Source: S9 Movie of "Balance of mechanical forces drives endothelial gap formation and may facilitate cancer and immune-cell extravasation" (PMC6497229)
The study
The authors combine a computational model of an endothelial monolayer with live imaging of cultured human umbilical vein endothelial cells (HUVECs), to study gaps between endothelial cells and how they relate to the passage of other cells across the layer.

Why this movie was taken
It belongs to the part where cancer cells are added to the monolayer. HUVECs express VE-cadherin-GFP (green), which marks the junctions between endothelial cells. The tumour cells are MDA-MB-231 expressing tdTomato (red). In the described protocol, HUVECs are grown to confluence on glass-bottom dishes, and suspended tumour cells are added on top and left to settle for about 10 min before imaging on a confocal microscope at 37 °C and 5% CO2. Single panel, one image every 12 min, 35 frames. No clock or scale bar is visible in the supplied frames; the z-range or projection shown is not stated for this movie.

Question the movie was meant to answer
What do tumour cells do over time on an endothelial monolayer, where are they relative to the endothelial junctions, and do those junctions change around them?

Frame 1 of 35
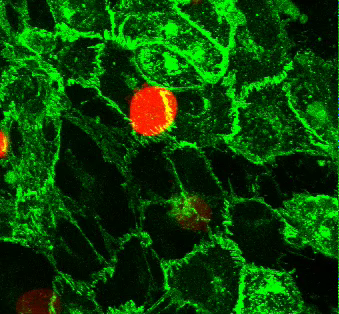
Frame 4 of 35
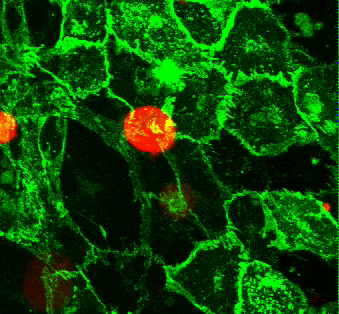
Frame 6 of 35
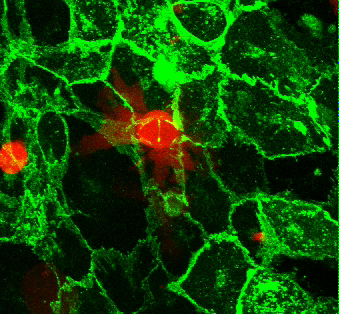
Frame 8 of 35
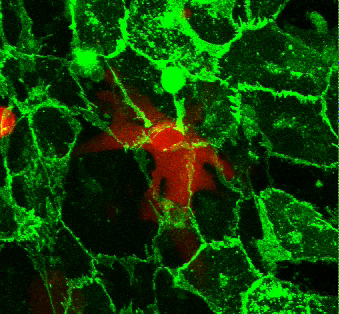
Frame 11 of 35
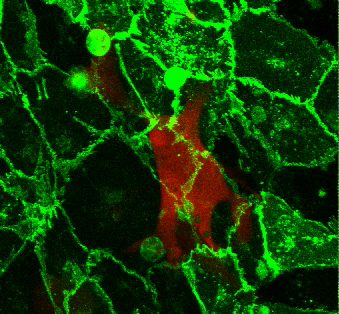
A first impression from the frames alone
An endothelial neighbour collapses just before the tumour cell starts to spread. In frames 1-3 the small cell has a smooth oval outline that seems to overlap other borders. By frame 4 it is a compact VE-cadherin mass, and thin tumour lobes first appear in frame 5. A second cell near a lobe tip collapses by frame 8. The order is visible; causality is inferred. Collapse could free space or weaken the converging junctions, tumour contact could trigger retraction, or the cell may already have been overlapping and poorly attached.

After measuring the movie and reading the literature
Endothelial neighbour balls up before tumour cell spreads
In one movie, a blood-vessel lining cell touching a tumour cell shrank into a small bright ball one frame before that tumour cell began to spread, but the tumour cell first spread in other directions and the vacated patch was closed by neighbouring lining cells; such losses are already known for these two cell types.

The first reader's sequence is real, in one entry event of one. A small oval endothelial cell touches the rounded tumour cell in frames 1-2, narrows in frame 3, and by frame 4 its outline has gone and a compact bright mass lies in its place. A strict detector finds no mass before frame 4 and one in every frame from 4 to 18. Tumour-cell area stays near 2,300 px through frame 4, then doubles in frame 5. At one image every 12 min, the lag is 0-24 min.

Whether the collapse caused anything is untested: there is no replicate, ablation, death marker or matched tumour-free sheet. The simplest causal version, that it freed space, came out against. No tumour signal was detected in the vacated patch in frames 4-11 (0 of 2,260 px), and lobes went west and northwest, then also south and southeast, while the collapsed cell lay north. The tumour cell had been moving away, neighbours met at the ball by frame 5, and the clear VE-cadherin opening lay under the tumour cell at frame 5.

Limits run the other way too. The opening rises slightly in frames 3-4, the patch was not drift-corrected, saturated green could hide red under the ball, and a tumour process runs north past the ball from about frame 16. A thick junction from the ball to the entry site leaves an indirect effect possible.

Order is not general here: one collapse preceded spreading and two events followed it, at frame 8 and frames 10-11, the last with no identified source cell. A dimmer tumour cell seems to extend at frame 6 with no collapse beside it, although the central cell may contribute. Two other rounded tumour cells show no obvious neighbour collapse.

The ball's nature is inferred. It is under half the tumour cell's diameter and stays single for about 3 h, against mitosis. Detachment or death fits best, from tumour contact or spontaneously in a crowded culture. Tumour-free S2 showed none in sampled frames, but is a separate 93-min recording.

The source paper presents entry at a vertex and resealing; I found no mention of endothelial loss. Rounding and detachment of HUVECs with MDA-MB-231 is already described, about 25% detaching after incorporation (PMC4183660). Tumour-induced endothelial necroptosis is also known and its role disputed. What remains is one differently timed case.

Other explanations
The two forms of the best explanation and the rivals sum to 100%.
A) Tumour contact triggered the loss (about 47%). For: contact in frames 1-2; collapse 2 near a lobe tip; known in these cells (PMC4183660). Against: 2 other rounded tumour cells (left edge, lower left) sit on the sheet through about 10-12 frames with no obvious neighbour collapse; event 3 was not clearly touched first.
B) Spontaneous loss in a crowded, late-passage sheet (about 37%). For: oval overlapping outline beforehand; dim round green bodies elsewhere. Against: 0 such balls in sampled S2 frames; the 2 clear collapses were close to the tumour cell.
C) Collapse helped entry by altering tension in the converging junction (about 8%). For: one-frame lead; junction geometry. Against: n=1; the other 2 events followed spreading; a dimmer tumour cell at (200,235) seems to extend in frame 6 with no compact mass beside it in frames 1-5, though that process may belong partly to the central cell. Freeing of space, as a form of this, failed the footprint and direction test within the limits above.
D) Mitotic rounding (about 5%). Against: small, no daughters, one ball for 15 frames, about 3 h.
E) Focus change or debris (about 3%). Against: the cell outline disappears as the ball appears, and neighbours re-seal.

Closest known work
Nearest: PMC4183660 (opened by passages): MDA-MB-231 on HUVEC monolayers, including VE-cadherin-GFP live imaging. Tumour cells displace endothelial cells; some detach, round up and become spherical; about 25% detached following incorporation. Same: cells, reporter, outcome. Differs: there the loss is described as following incorporation and tumour cells occupy the space, spreading between endothelial cells. Left as new here: one neighbour collapsing one frame before visible spreading, its patch re-sealed by neighbours.
PMC8188212 (opened) and PMC7889896 (opened): tumour-induced HUVEC necroptosis promoting transmigration, both citing Strilic 2016 (not opened); population-level, not single neighbours.
PMC5386469 (opened): argues for RIPK1/RIPK3-dependent permeability independent of necroptosis.
PMC4266671 (opened): uveal melanoma intercalation; no matching passage on endothelial collapse.
PMC6433661 (opened): brain endothelium; transmigrated melanoma cells often seen near damaged endothelial cells.

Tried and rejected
Compact-mass detection at a loose threshold was unspecific (perinuclear spots, thick junctions), so only the strict setting is used. A similar detector in S2 found only late masses; those viewed closely were a perinuclear spot and clumped junctions. Ball fluorescence was dropped because of saturation. Red sector counts in frames 1-4 reflect the off-centre round cell, not lobes. Ball identity after frame 18 (granules, then a ball at (253,122) in frame 32) could not be followed with confidence. Near-versus-far collapse rates were not computed: too few events and the lobes soon cover much of the field.

